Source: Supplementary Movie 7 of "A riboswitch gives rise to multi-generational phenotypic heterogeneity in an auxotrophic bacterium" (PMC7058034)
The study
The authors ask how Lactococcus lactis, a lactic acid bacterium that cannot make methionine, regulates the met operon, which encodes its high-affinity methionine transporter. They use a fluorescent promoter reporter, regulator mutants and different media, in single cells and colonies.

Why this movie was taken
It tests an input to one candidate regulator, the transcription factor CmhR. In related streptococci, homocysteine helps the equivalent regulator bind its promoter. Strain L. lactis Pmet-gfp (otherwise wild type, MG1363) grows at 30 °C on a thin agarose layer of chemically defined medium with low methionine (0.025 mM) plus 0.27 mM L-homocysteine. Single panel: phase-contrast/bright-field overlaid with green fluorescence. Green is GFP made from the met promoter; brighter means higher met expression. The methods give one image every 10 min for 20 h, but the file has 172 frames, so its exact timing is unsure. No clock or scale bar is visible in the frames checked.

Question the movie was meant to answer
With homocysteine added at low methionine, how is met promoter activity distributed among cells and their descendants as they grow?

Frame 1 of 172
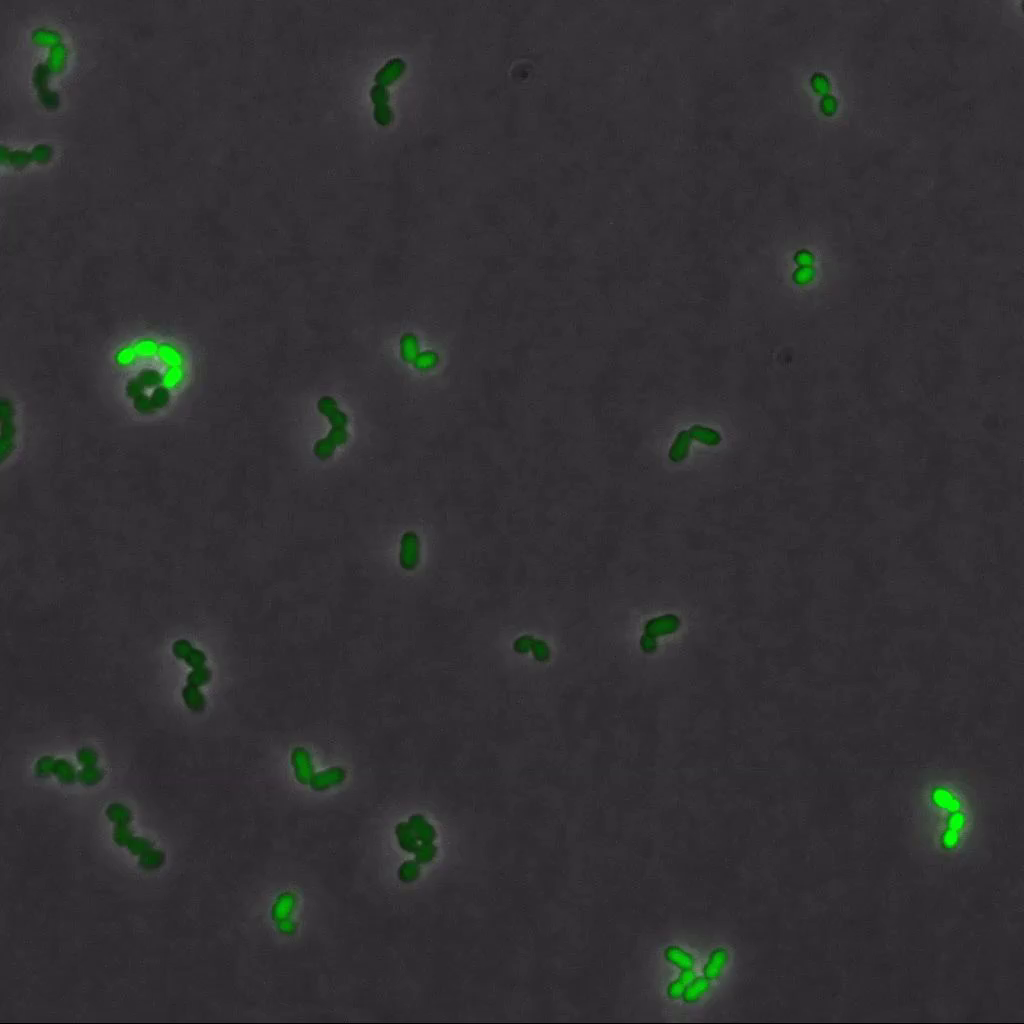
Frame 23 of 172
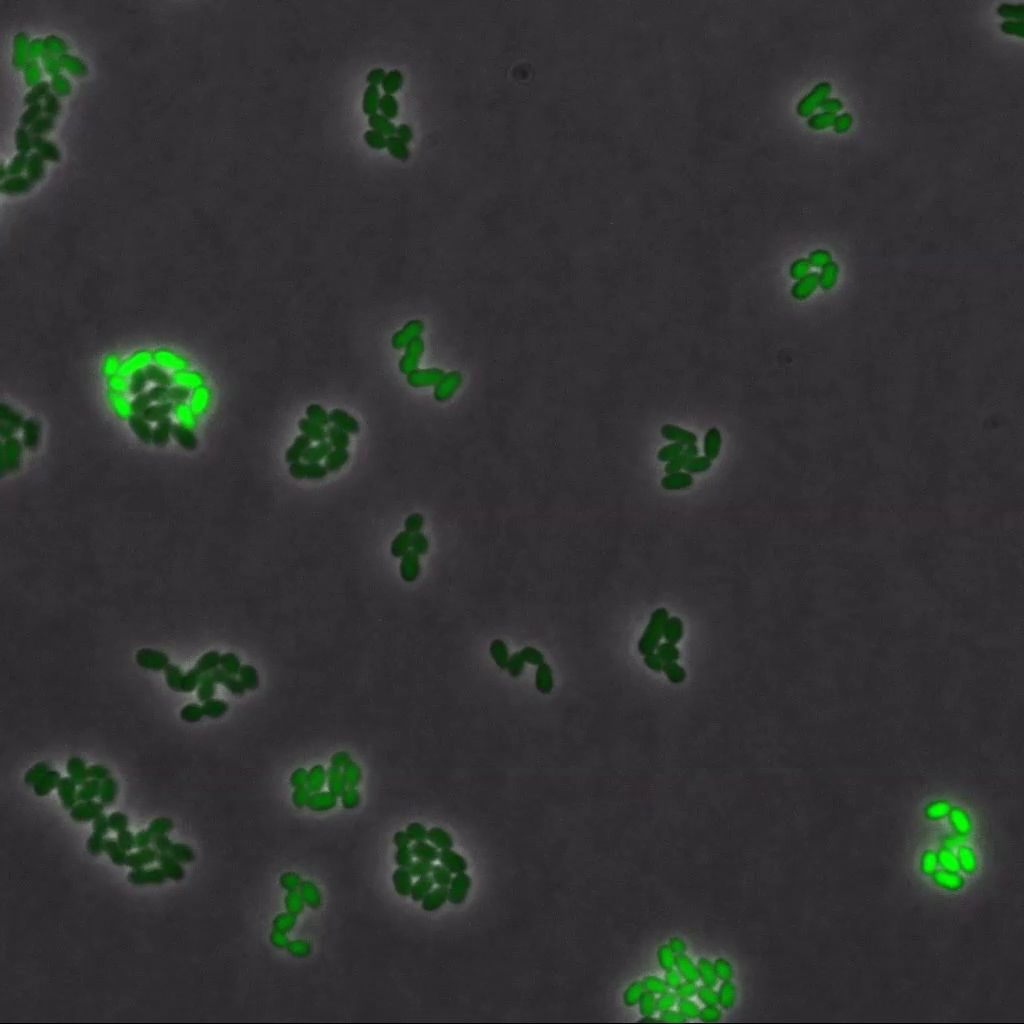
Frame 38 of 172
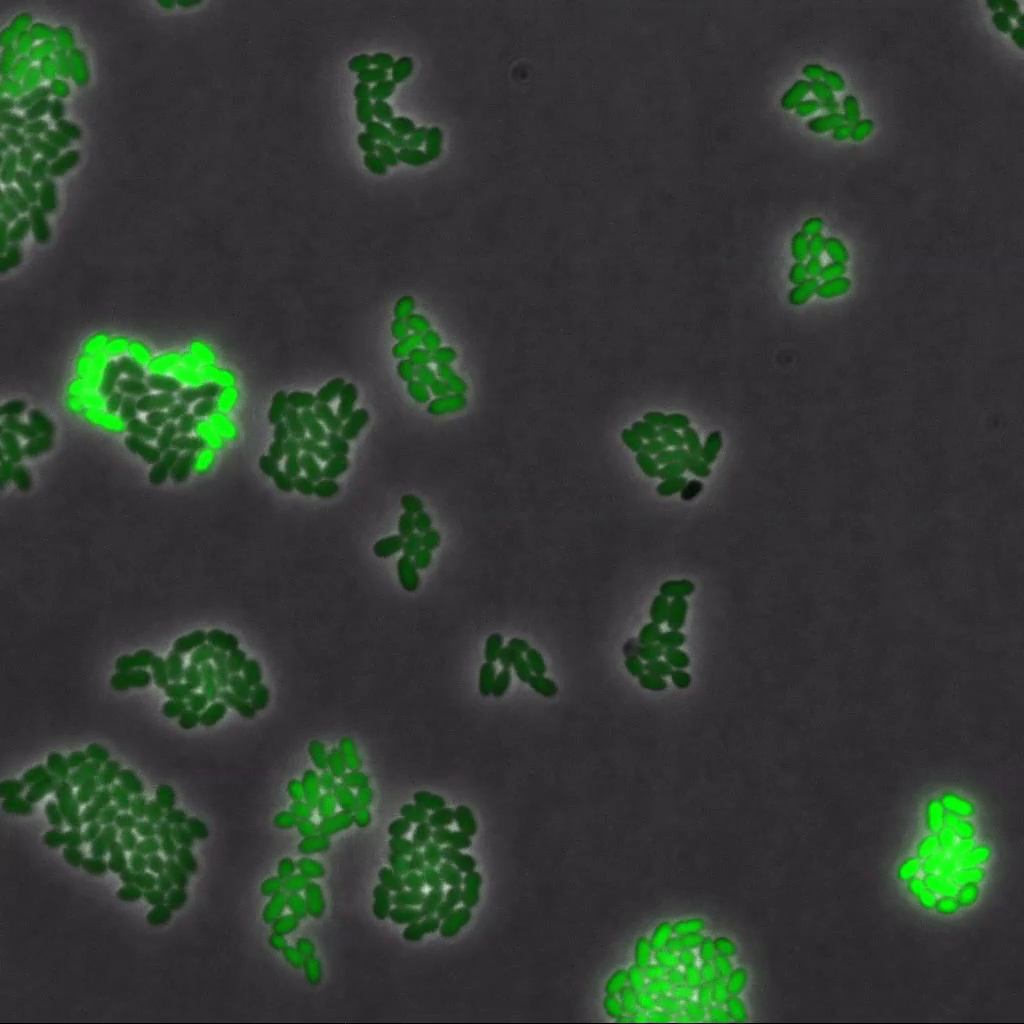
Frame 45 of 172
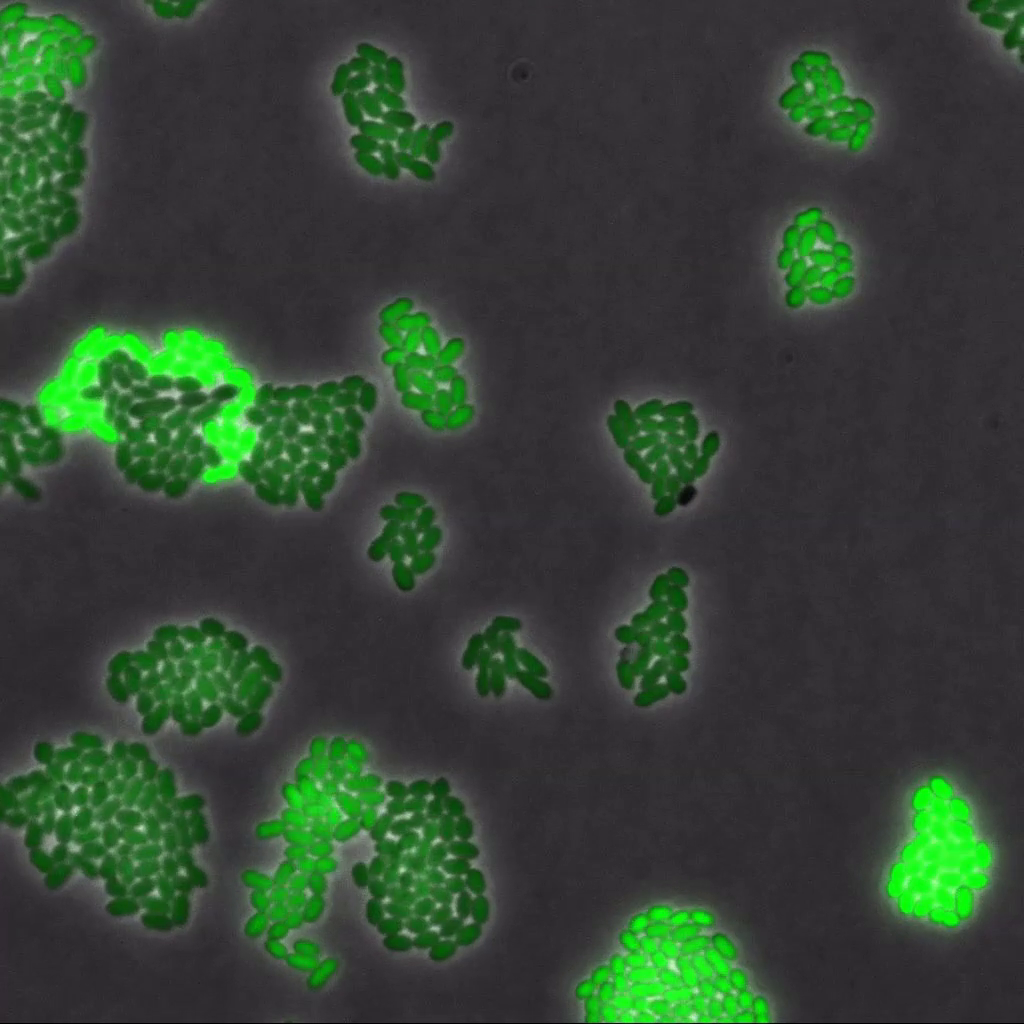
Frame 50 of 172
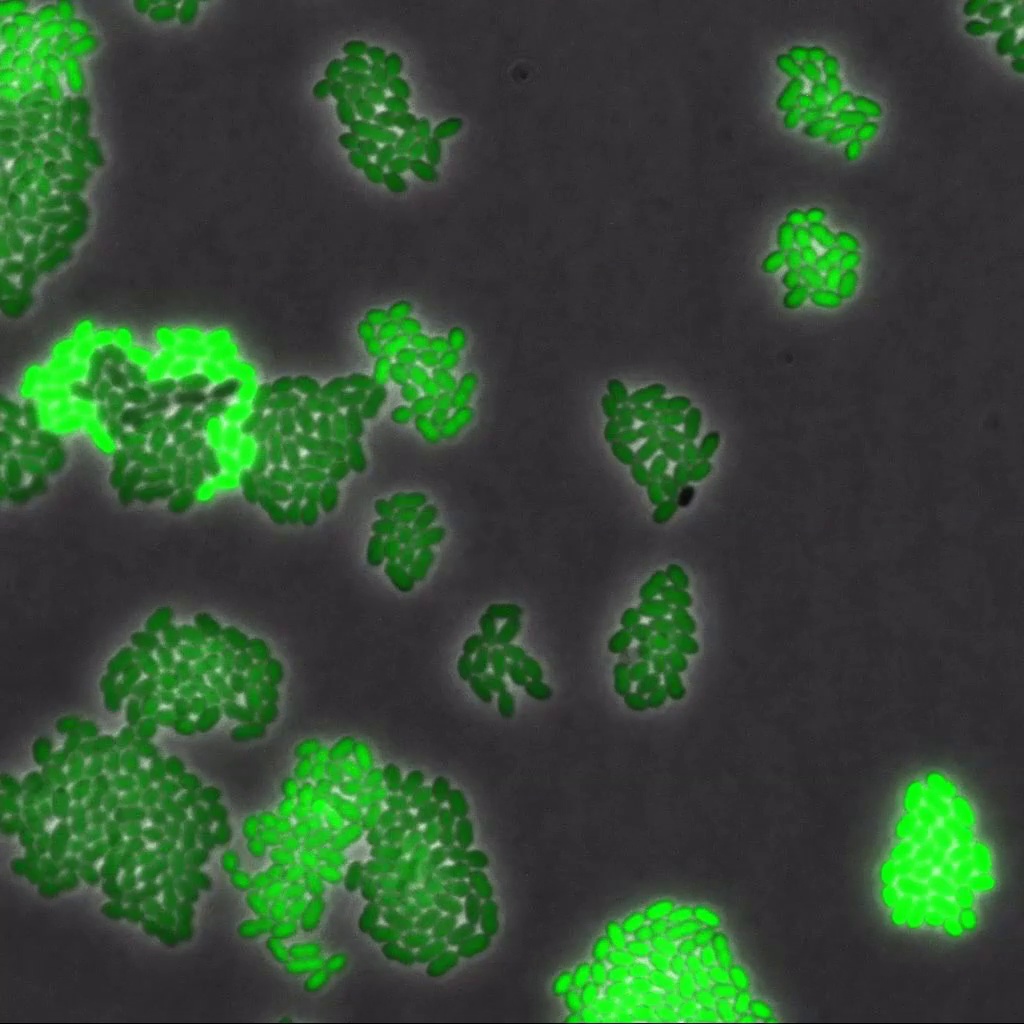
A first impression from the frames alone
Very bright and dim met states are each inherited for several doublings while the cells touch. Seen: the bright founder chain yields only bright descendants and the touching dim ring only dim ones. The border stays sharp through growth, even when the bright arm is wedged between two dim populations. Bright cells stay near display saturation through several doublings, so they must keep making GFP. Inference: the state is held inside each lineage and is not set by local methionine or homocysteine, which neighbours must nearly share. Homocysteine at this dose does not erase the dim state. A self-sustaining loop through the imported amino acid or its sensor would fit, but the movie does not identify it.

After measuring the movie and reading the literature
Bright and dim bacterial families keep their state
Touching families of bacteria kept very different activity of a methionine-uptake gene switch for about three doublings, with no change of state in 3,425 frame-to-frame cell links, and the source paper already reports this inheritance and that homocysteine does not remove it.

What this movie cannot show comes first. It has no raw images, no second reporter and no measure of methionine, so the cause of the two states is untested here.

What is seen is clear. At the left of the field a chain of very bright cells lies against a ring of dim ones. In frames 1-55, through about 2.9 doublings, none of 3,425 frame-to-frame cell links crosses from one class to the other. In frames 56-90, 4 of 6,776 do: two bright cells that suddenly go black, as if they burst or leaked, and one position that flips and flips back. Neither looks like switching.

Clipping is the obvious worry, since up to three quarters of bright pixels are saturated. But when the signal falls later and clipping ends, the two groups remain apart. Nor is the brightness left over from the founders: bright area grows 7.6 fold and summed signal at least 7.75 fold, where dilution would leave the sum flat.

The finding would be refuted if dim cells brightened at the border. In raw pixels they seem to. A glow model fitted beside one isolated bright colony, and checked on other agar, accounts for this; after correction border cells are slightly lower than far ones, probably from over-subtraction. This could be modelled only after growth had ended. The wedged arm is within 8% of other bright cells, but that rests on 4-5 cells.

The interpretation needs narrowing. The class is held within families, but the level is not independent of conditions: separate colonies rise about 1.5-2 fold together and later fall together. Slower dilution as growth slows may explain the rise. All 16 separate colonies kept their dim or brighter class to frame 37, yet order within the dim class was not remembered.

Other recordings agree: Movies 1, 2 and 8 contain bright and dim families side by side, although some Movie 2 colonies brighten in part. The Delta-met Movie 5 has no such split.

The source paper already reports stable inheritance (Fig. 1), tens of generations without mutations, and homocysteine leaving the heterogeneity practically unchanged (Fig. 5). It proposes a riboswitch and starvation lock. Similar lineage memory is known in other bacteria. Only the counts and controls are added, so this is a sound but ordinary confirmation.

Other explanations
(a) Passive dilution of old GFP. Against: integrated signal x7.75 (bright) and x3.3 (never clipped) as area grows. <2%.
(b) Clipping makes two classes from a continuum. For: up to 75% of bright pixels clipped. Against: gap persists in frames 80-110 without clipping. <3%; clipping does hide true bright levels before frame 60.
(c) Local medium sets the class. Against: touching cells differ throughout, 0 of 3,425 links cross; wedged arm within 8% of the bulk (4-5 cells). About 3%. Shared conditions or slower dilution probably cause the common rise.
(d) Contact changes neighbours. For: raw border excess, e.g. 64 vs 40 at frame 20, at or above the upper end of the glow on agar. Against: after glow subtraction border cells are lower, not higher. About 5%. The lower residual (6-10 units) is probably over-subtraction; a small real decrease is not excluded.
(e) Genetic variants. Untestable here; the paper sequenced both colony types and sectors and found none. About 3%.

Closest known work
PMC7058034 (source, opened) is nearest: same strain, movie and conclusion. What is left as new is only the link count, dilution bound and glow-corrected border check, which support its claim.
PMC10359894 (opened by search passages): E. coli mar promoter; sub-lineages in microcolonies keep similar activity for several generations. Same kind of memory, other operon and organism.
PMC12456302 (opened by search passages): Microcolony-seq; states inherited >20 generations and reset in stationary phase. Same kind, other species.
PMC6173691 (abstract only): Salmonella SPI-1 ON and OFF lineages.
PMC5359408 (abstract only): CmhR activates met genes in S. pneumoniae.
PMC7375092 (opened by search terms): L. lactis sulfur amino acid biosensors; the terms returned only its citation of the source.

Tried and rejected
Dilution was rejected. Clipping was rejected as the source of the two classes. Raw border brightening was found, then removed by a glow model with a held-out check; that model is too weak beyond 13 px and probably over-subtracts on cells. A first linking run with automatic thresholds gave 192 crossings; most of those listed cluster at frame 99, where the threshold jumped, so thresholds were fixed inside the gap seen in a check and only frames 1-90 were used. A graded memory across all colonies failed within the dim class. No near-duplicate frames. The Movie 1 histogram was discarded because the cell mask and crop failed; that movie was judged by eye. Distance bins for the neighbouring colony were mostly 1-8 cells and serve only as support.

